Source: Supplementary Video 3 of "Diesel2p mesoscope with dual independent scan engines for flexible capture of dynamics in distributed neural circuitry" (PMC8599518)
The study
The authors build a two-photon microscope with a large field of view and two independently steered, temporally multiplexed laser beams (Pathways 1 and 2), and test it by calcium imaging of neurons in the living mouse brain.

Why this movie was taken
It is a large-field test using both pathways at once. An awake mouse expressing the calcium sensor GCaMP6s (brighter when calcium rises; shown in greyscale) is imaged through a cranial window; the paper's GCaMP6s mice carry the sensor in excitatory neurons, with a 5 mm window over the right visual cortex. Left panel: Pathway 01; right panel: Pathway 02. They are adjacent strips of cortex, each 1.5 x 5 mm (1024 x 4096 pixels), at 371 µm depth. Acquired at 3.85 frames/s and displayed at 15x real time; no running clock is printed, and it is not stated whether movie frames were averaged or skipped. No stimulus is mentioned. Scale bar 1000 µm.

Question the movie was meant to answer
What neuronal calcium activity can be seen across the two strips when both are scanned simultaneously, and how does image quality vary over the field?

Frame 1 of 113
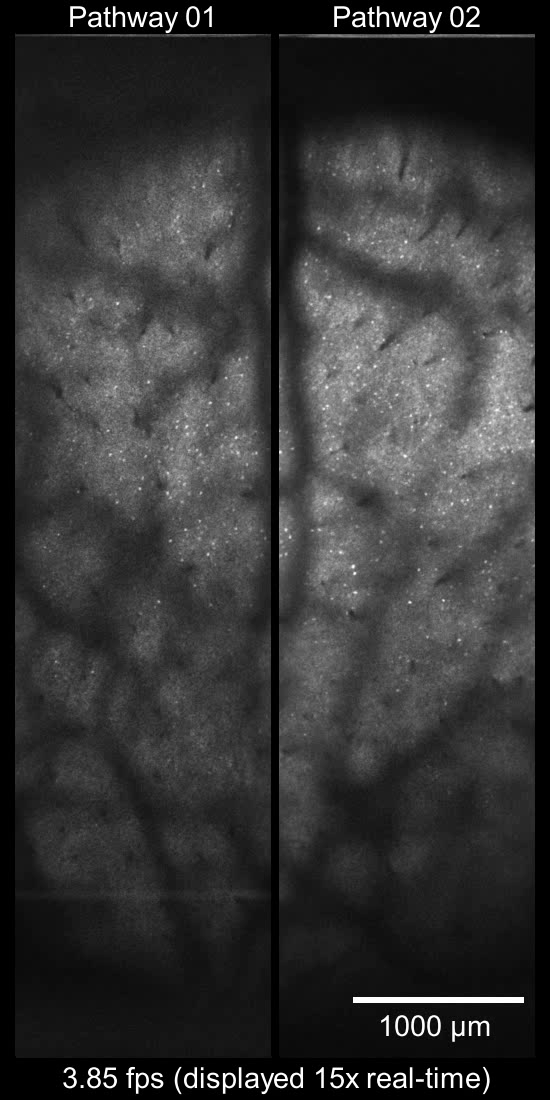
These strips cut through the living mouse cortex at 371 µm, probably deep layer 2/3 to layer 4, where excitatory neurons carry GCaMP6s. When such a neuron fires, calcium enters through voltage-gated channels, binds the sensor's calmodulin and brightens it. GCaMP6s is known to decay over about a second or longer, so acquisition every 0.26 s can follow bursts but not individual spikes. The experiment asks which neurons across millimetres of cortex become active, and when, in an awake animal with no stated stimulus.

Scattered cell bodies already stand out as bright points in both strips, most densely in the upper and middle cortex. One frame cannot tell a firing neuron from one that is bright because of high resting calcium or heavy expression. The grainy glow between them is probably neuropil, the sensor-filled dendrites and axons, plus unresolved cells.

Blood carries no sensor and absorbs light: the broad, soft dark bands are probably shadows of surface vessels, and the short, sharp dark streaks are vessels crossing the imaged depth, likely penetrating ones. Tissue fades toward both ends of the strips, especially the lower end, where few somata resolve. Window edges, cortical curvature or weaker expression could explain this, so dimness there does not mean silent neurons.

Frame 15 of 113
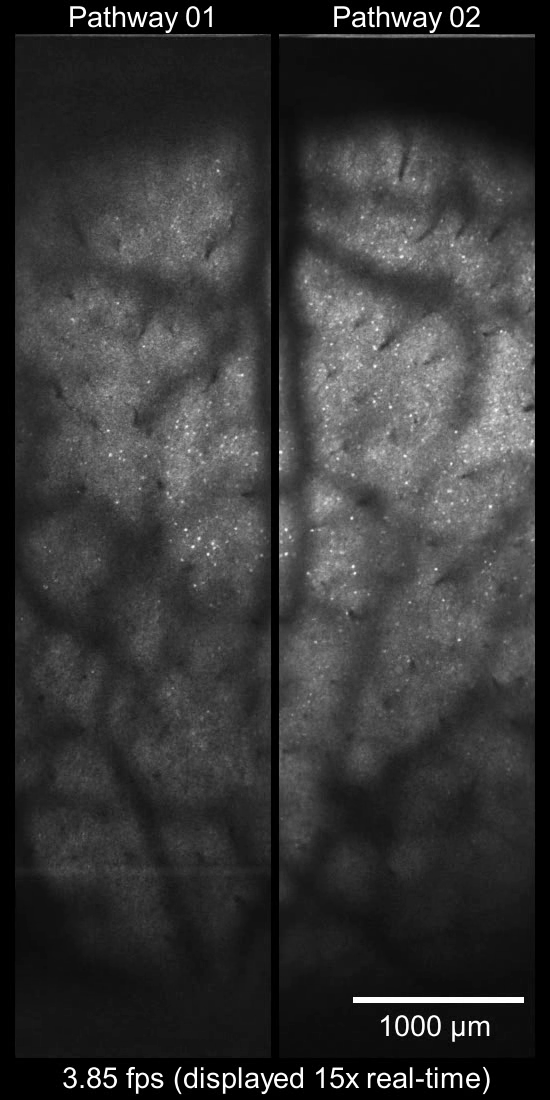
A local group of excitatory neurons has become active together in the middle of the Pathway 01 strip, beside its border with Pathway 02. About twice as many somata there brighten as fade; the strongest do so within the first eight frames, roughly 2 s if none were skipped, and stay up. The neuropil at their level dips briefly and then recovers. Just across the border, the brightest Pathway 02 somata rise over the same frames from an already bright start, so one active patch may span both strips.

Meanwhile, many of the somata that began bright in upper Pathway 01 have dimmed. Upper-central Pathway 02 shows turnover instead: some cells that began bright fade while a similar or larger number brighten, and its neuropil hardly changes overall. The vessels keep their positions, so the opposite changes within Pathway 01 are hard to explain by tissue movement or a laser-power change, and fit calcium rising in one group while it decays in another.

Neighbouring cortical neurons often share inputs and recurrent connections, so common drive, perhaps visual or linked to the animal's behavioural state, is a plausible guess. The sustained brightness suggests repeated firing, but slow GCaMP6s decay also prolongs it.

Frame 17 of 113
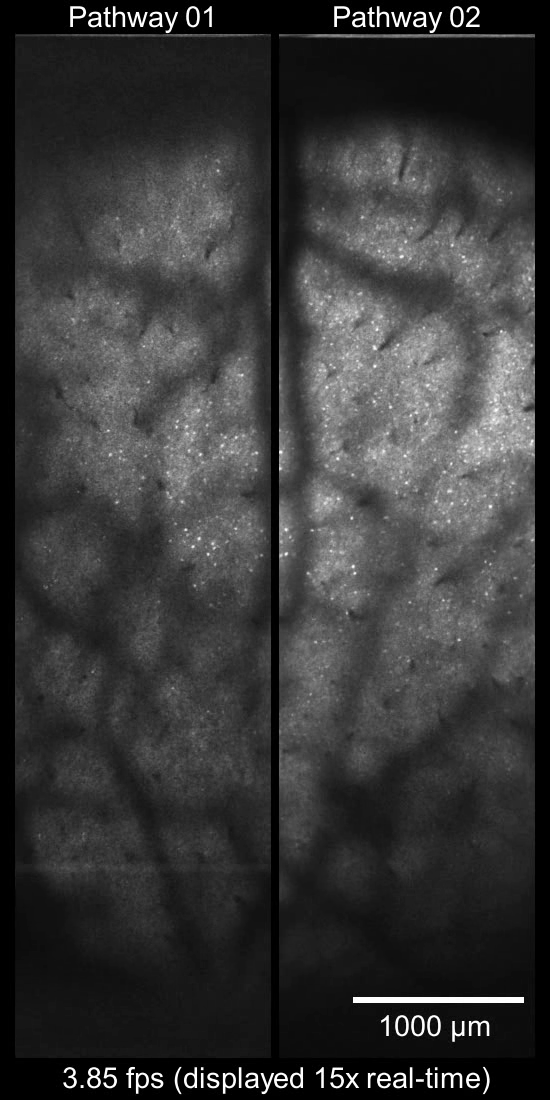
A diffuse calcium signal is rising across both strips, strongest in upper-central Pathway 02. The neuropil there gains about 4 to 5% in only two frames, and the neuropil of middle Pathway 01 gains about 1 to 2%. The brightening extends across the vessel shadow toward the outer edge of Pathway 02, so it spans roughly a millimetre or more rather than one tight cluster.

Rather few individual excitatory neurons stand out more so far, in Pathway 02 and in the Pathway 01 border patch alike, and almost none fade. Neuropil carries the sensor in axons and dendrites as well as unresolved cells, so its earlier, broader rise may reflect input arriving over a wide area, with local spiking following in some cells. Each displayed frame appears to blend several neighbouring ones, so a sharp onset would look like this ramp and its true speed cannot be read.

The rise is uneven across the tissue, which argues against a simple laser-power change, and vessels stay in place. Less light-absorbing blood or slight movement in depth could still contribute.

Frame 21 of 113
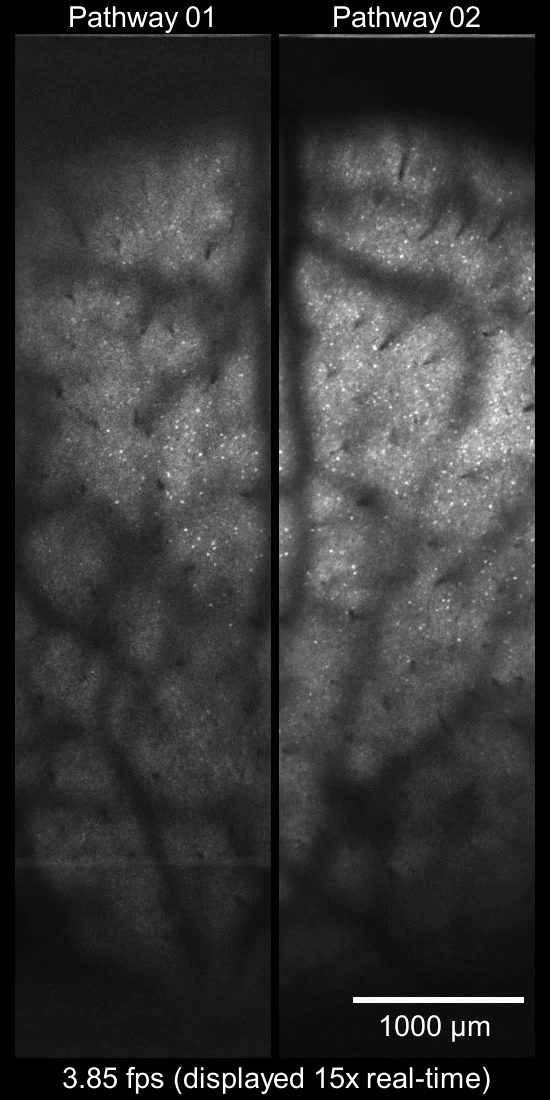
The balance of activity is shifting toward the upper cortex. Excitatory neurons in upper-central Pathway 02 and the cortex just below it keep joining: clearly more somata brighten than fade, as expected if the diffuse input first seen at frame 17 now drives local spiking. The neuropil there reaches a peak around frames 19 to 20 and has just begun to ease, so somatic calcium is still climbing as the diffuse signal turns over.

The neurons in middle Pathway 01 and some of their neighbours across the border have meanwhile dimmed modestly, along with the neuropil around them, which falls by about 5% on the Pathway 01 side. A few somata there remain bright. A gradual, uneven fade fits firing that slackens in some cells but not others. Pumps and exchangers would then clear calcium from the cytoplasm, and the sensor would release its calcium only slowly.

The neuropil of middle Pathway 01 peaks a frame or two before that of Pathway 02. That small lag could mean that the activity shifts across the cortex, but it is shorter than the blending between frames and does not establish a wave. Vessels stay in place, though slight drift in depth could contribute.

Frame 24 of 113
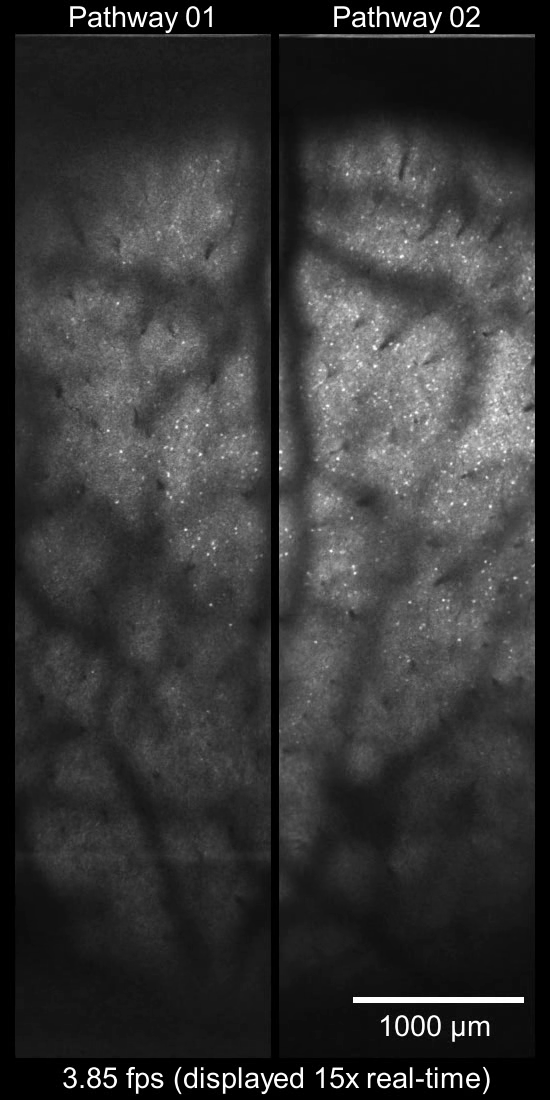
Diffuse calcium signal is subsiding while the recruited cells hold. The neuropil of upper-central Pathway 02 loses roughly 3 to 5% of its brightness in three frames, and the neuropil of Pathway 01 also dims slightly. The somata embedded in it keep their brightness above that background: in upper-central Pathway 02 more of them gain contrast than lose it, so cell bodies stand out better against a darker surround.

Input onto axons and dendrites may be falling away while the neurons it drove still carry raised calcium. If these are unskipped acquisition frames, only about 0.8 s has passed, too short for slow GCaMP6s to return to baseline in those somata, so they need not still be firing.

The border patch changes little, with a slight fade on both sides and a subset of somata staying bright. Those cells may still be firing, or may simply have high resting calcium or heavy expression. Because the neuropil falls in both strips, a shared cause such as more light-absorbing blood is also possible.

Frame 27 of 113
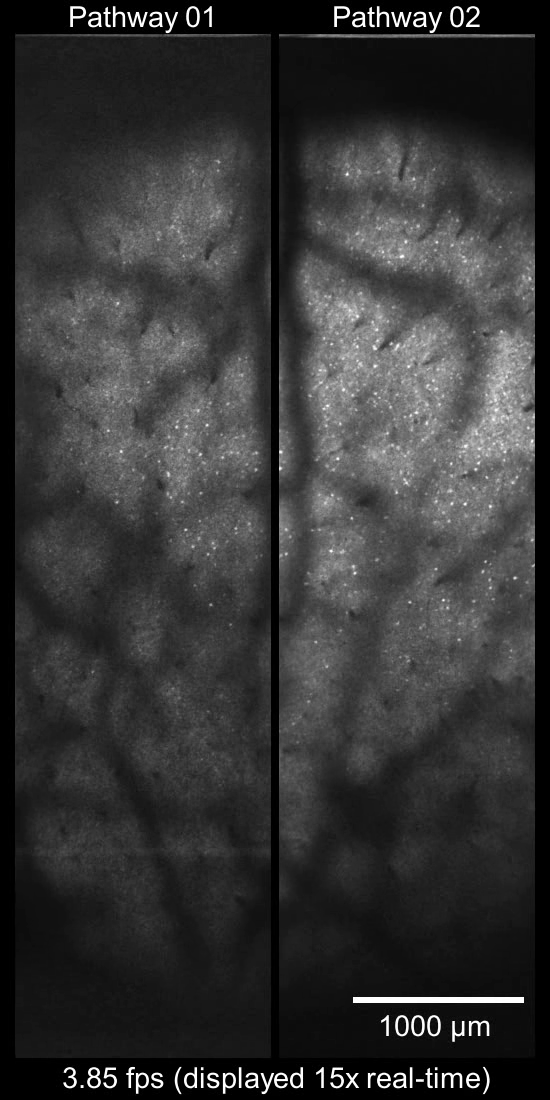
The diffuse calcium signal keeps draining from both strips. The neuropil of central Pathway 02 falls by a further 3 to 4%, now about 11% below its crest near frame 19, and the neuropil of Pathway 01 dims by about 2 to 3%. No new group of excitatory neurons clearly switches on.

The cell bodies do not follow uniformly. In upper-central Pathway 02 a few more somata gain contrast than lose it, while the border patch fades: in middle Pathway 01 more than twice as many somata dim as brighten. So the fall in diffuse signal is shared across the cortex, but cells differ in how long they stay bright. Neurons that remain bright are probably still firing, or have high resting calcium or heavy sensor expression.

If no frames were skipped, about 2 s have passed since the neuropil crested, which fits input that slackened and calcium that was then cleared, reported with GCaMP6s delay. A slow change in blood absorption or focus could also dim the neuropil in both strips, although vessels stay in place.

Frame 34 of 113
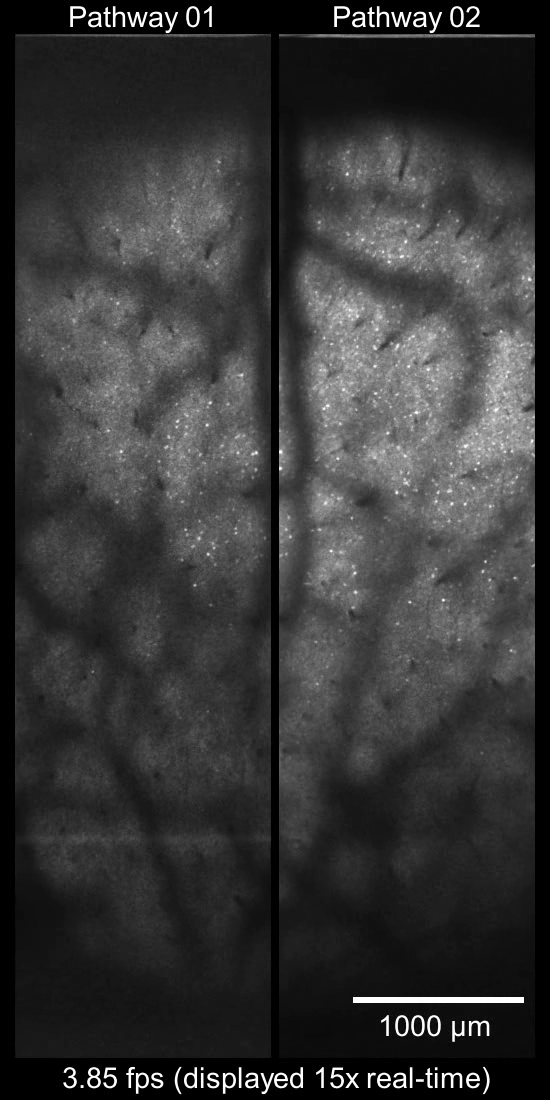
The border patch reaches its quietest point so far and then turns. Excitatory neurons in middle Pathway 01 and just across the border keep dimming for about four frames, to a low near frame 31, and then brighten again. By the current frame the Pathway 01 group is back near its starting level, with several individual somata brighter than at frame 27, and the Pathway 02 side has gained slightly. Because both sides dip and recover together, they probably share input or recurrent drive.

The neuropil turns at almost the same time. It bottoms out near frame 29 in both strips and then rises by about 3% in central Pathway 02, with a smaller gain in Pathway 01. A broad return of input that starts to drive the border cells would explain both.

In upper-central Pathway 02 somewhat more somata dim than brighten while the neuropil recovers, so fewer cells stand out. If no frames were skipped, the interval lasts about 1.8 s, long enough for cells whose firing slackened to lose much of their GCaMP6s signal. Vessels remain in place, although a slight local focus shift could contribute.

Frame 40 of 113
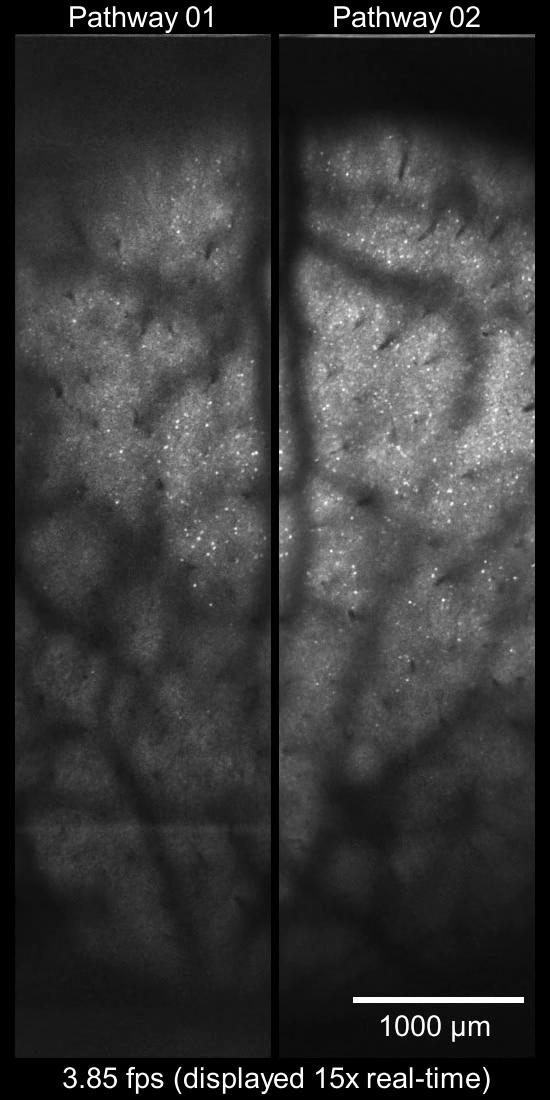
The border patch is being recruited strongly. In middle Pathway 01 about five times as many excitatory neurons brighten as fade, the brightest quarter gaining about a quarter in contrast, and several somata just across the border in Pathway 02 rise as well. The neuropil at the border brightens by about 4%. Somata and neuropil rising together on both sides fits renewed input that drives local spiking, with recurrent connections perhaps adding to it.

Upper-central Pathway 02 first continues its fade: its bright somata lose contrast to a low near frame 37. Over the last three frames they turn and brighten, and the neuropil among them climbs by about 3 to 5%. So the two regions are no longer opposed; the border group leads and upper-central Pathway 02 begins to follow. Somata in upper Pathway 01 also gain slightly.

If no frames were skipped, the interval lasts about 1.6 s, and the rise is smoothed by the blending of neighbouring frames. Vessels hold position, and gains that differ so much between regions are hard to explain by a laser-power change.

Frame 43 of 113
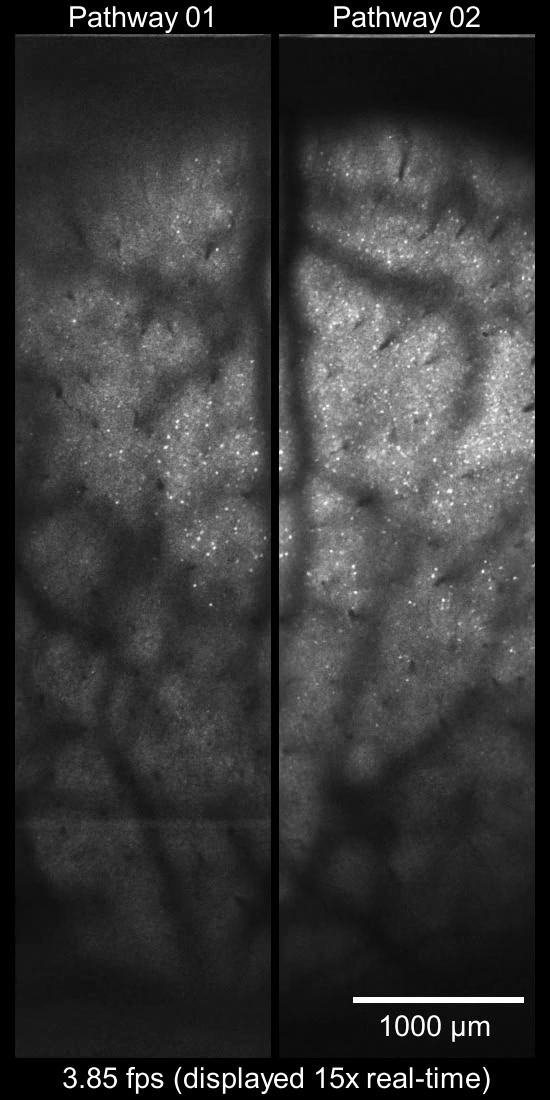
Excitatory neurons across most of both strips are brightening together, the broadest rise so far. In upper-central Pathway 02 somata that gain outnumber those that fade by about eight to one; the cortex above, below and toward the outer edge gains too, as does the border patch on both sides. The neuropil of central Pathway 02 climbs by another 3 to 5% and at the border rises slightly. Renewed, widespread input that drives local spiking is a reasonable guess, perhaps linked to the animal's state. In other work, arousal is known to shift activity in several sensory areas of mouse cortex at once, and not in the same direction everywhere (PMC5883328).

The exception is upper Pathway 01, where the neuropil is already dimming after a crest near frame 40 while somata hold. Pathway 01 therefore peaks slightly before Pathway 02, by less than a second if no frames were skipped.

This interval covers only about 0.8 s, so the slow sensor is still integrating the rise. A uniform laser-power change would not give a regional pattern with a lag, and vessels hold position, though blood absorption or a small focus shift could add to the neuropil change.

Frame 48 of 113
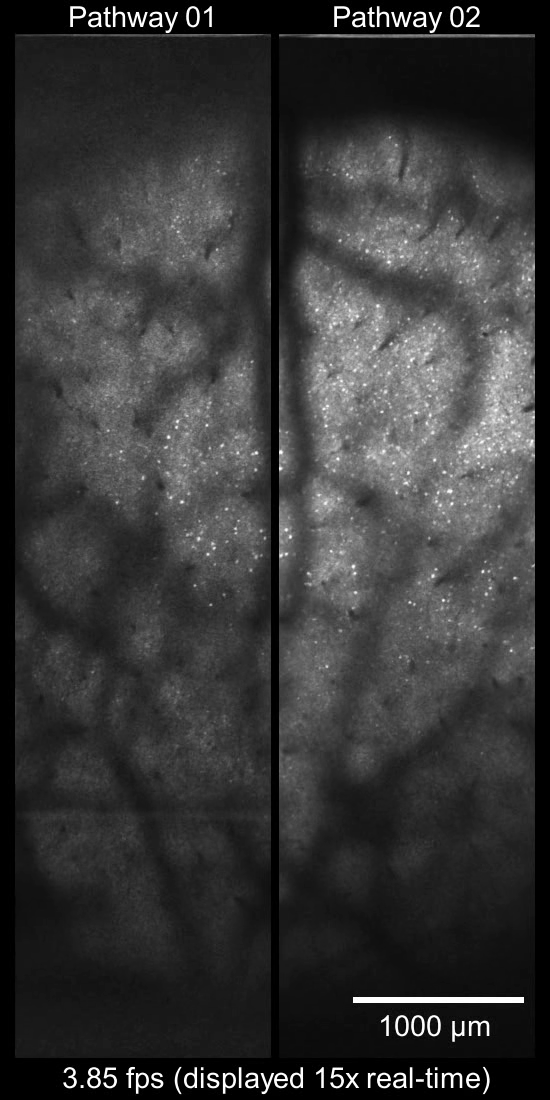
Recruitment in upper-central Pathway 02 has probably levelled off. The excitatory neurons that joined by frame 43 mostly stay bright across the upper-central region and toward the outer edge; slightly more somata rise than fade, and no new group switches on together. If no frames were skipped, this lasts about 1.3 s, so continued firing is plausible, but slow GCaMP6s decay could still carry much of the signal.

Upper Pathway 01 is quieting: several times as many somata fade there as brighten, and its neuropil loses about 4 to 5%. The neuropil also eases by about 2 to 4% in the rest of both strips, while Pathway 02 somata keep their contrast. Diffuse input onto dendrites and axons may be subsiding while recruited cells keep raised calcium. Because the dimming touches both strips, a shared cause is also possible, such as more blood absorbing light or a slight optical change.

The border patch keeps its brightest somata on both sides, which fits sustained firing or slow decay after the recent rise.

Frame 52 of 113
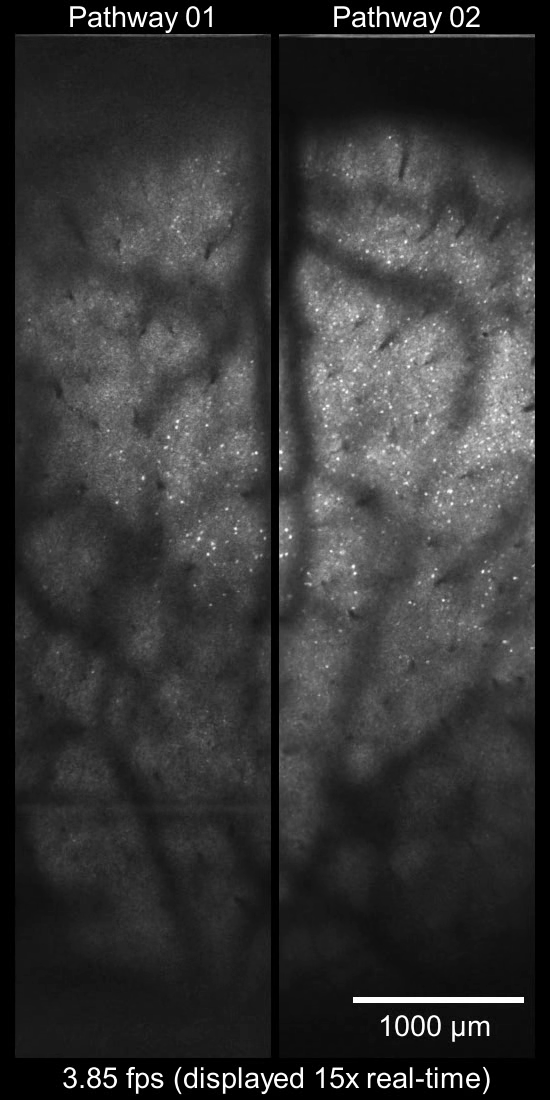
Diffuse calcium signal continues to ebb, and some groups of excitatory neurons now fade with it. The neuropil dims by about 2 to 3% in most of both strips. In middle Pathway 01 more somata fade than brighten, and so do the scattered cells farther down Pathway 02 and those near its upper end. The losses are gradual and no group switches off abruptly. If no frames were skipped, this takes about 1 s, which fits slackening firing, with calcium being cleared and GCaMP6s releasing it slowly.

Somata in upper-central Pathway 02 behave differently: slightly more gain contrast than lose it, so they stand out well against the darker neuropil. On the Pathway 02 side of the border patch a few somata also rise a little further, so the two sides of that patch begin to part. Continued local drive could keep those cells firing.

Vessels stay in place, and the uneven change argues against a uniform laser change, but the fade is small enough that blood absorption or a slight focus shift could contribute.

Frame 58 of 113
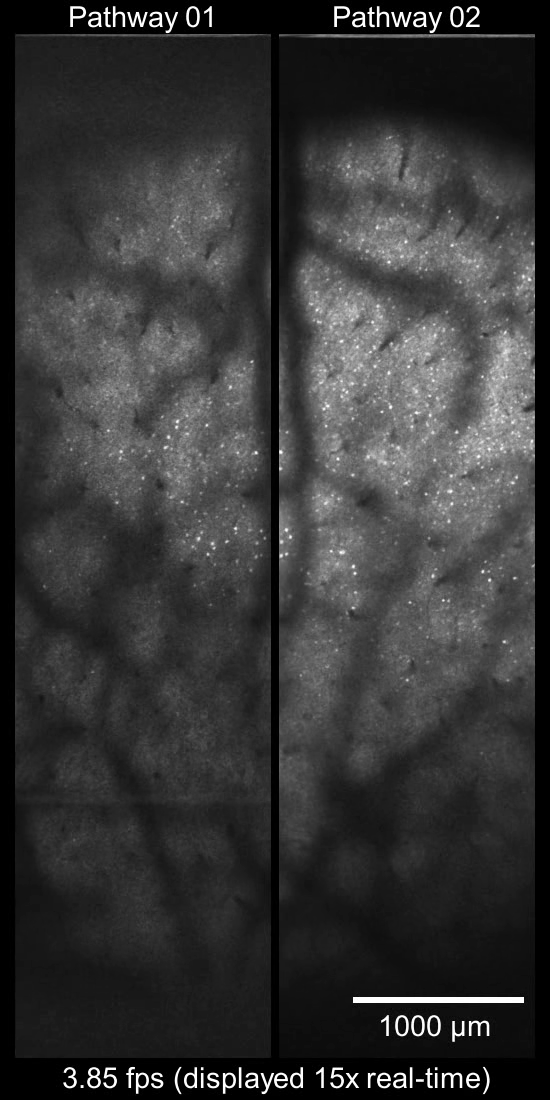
Excitatory neurons are turning over rather than acting as one group. In upper-central Pathway 02 as many somata brighten as fade, at different moments, so the number standing out stays about the same while the neuropil between them dims by about 1 to 3%. If no frames were skipped, this lasts about 1.6 s, long enough for GCaMP6s to lose much of a brief burst's signal, so some of these cells are probably firing anew.

Near the upper end of Pathway 02 the balance tips toward activity: about twice as many somata brighten as fade, and the neuropil there gains about 4%. Local input probably strengthens there alone, since the rest of the strip does not share the gain.

The border patch keeps waning in middle Pathway 01, where fading somata outnumber rising ones, although its brightest cells persist. Across the border the brightest cells hold while their neighbours dim. Vessels remain in place, and opposite changes within Pathway 02 make a single optical cause unlikely.

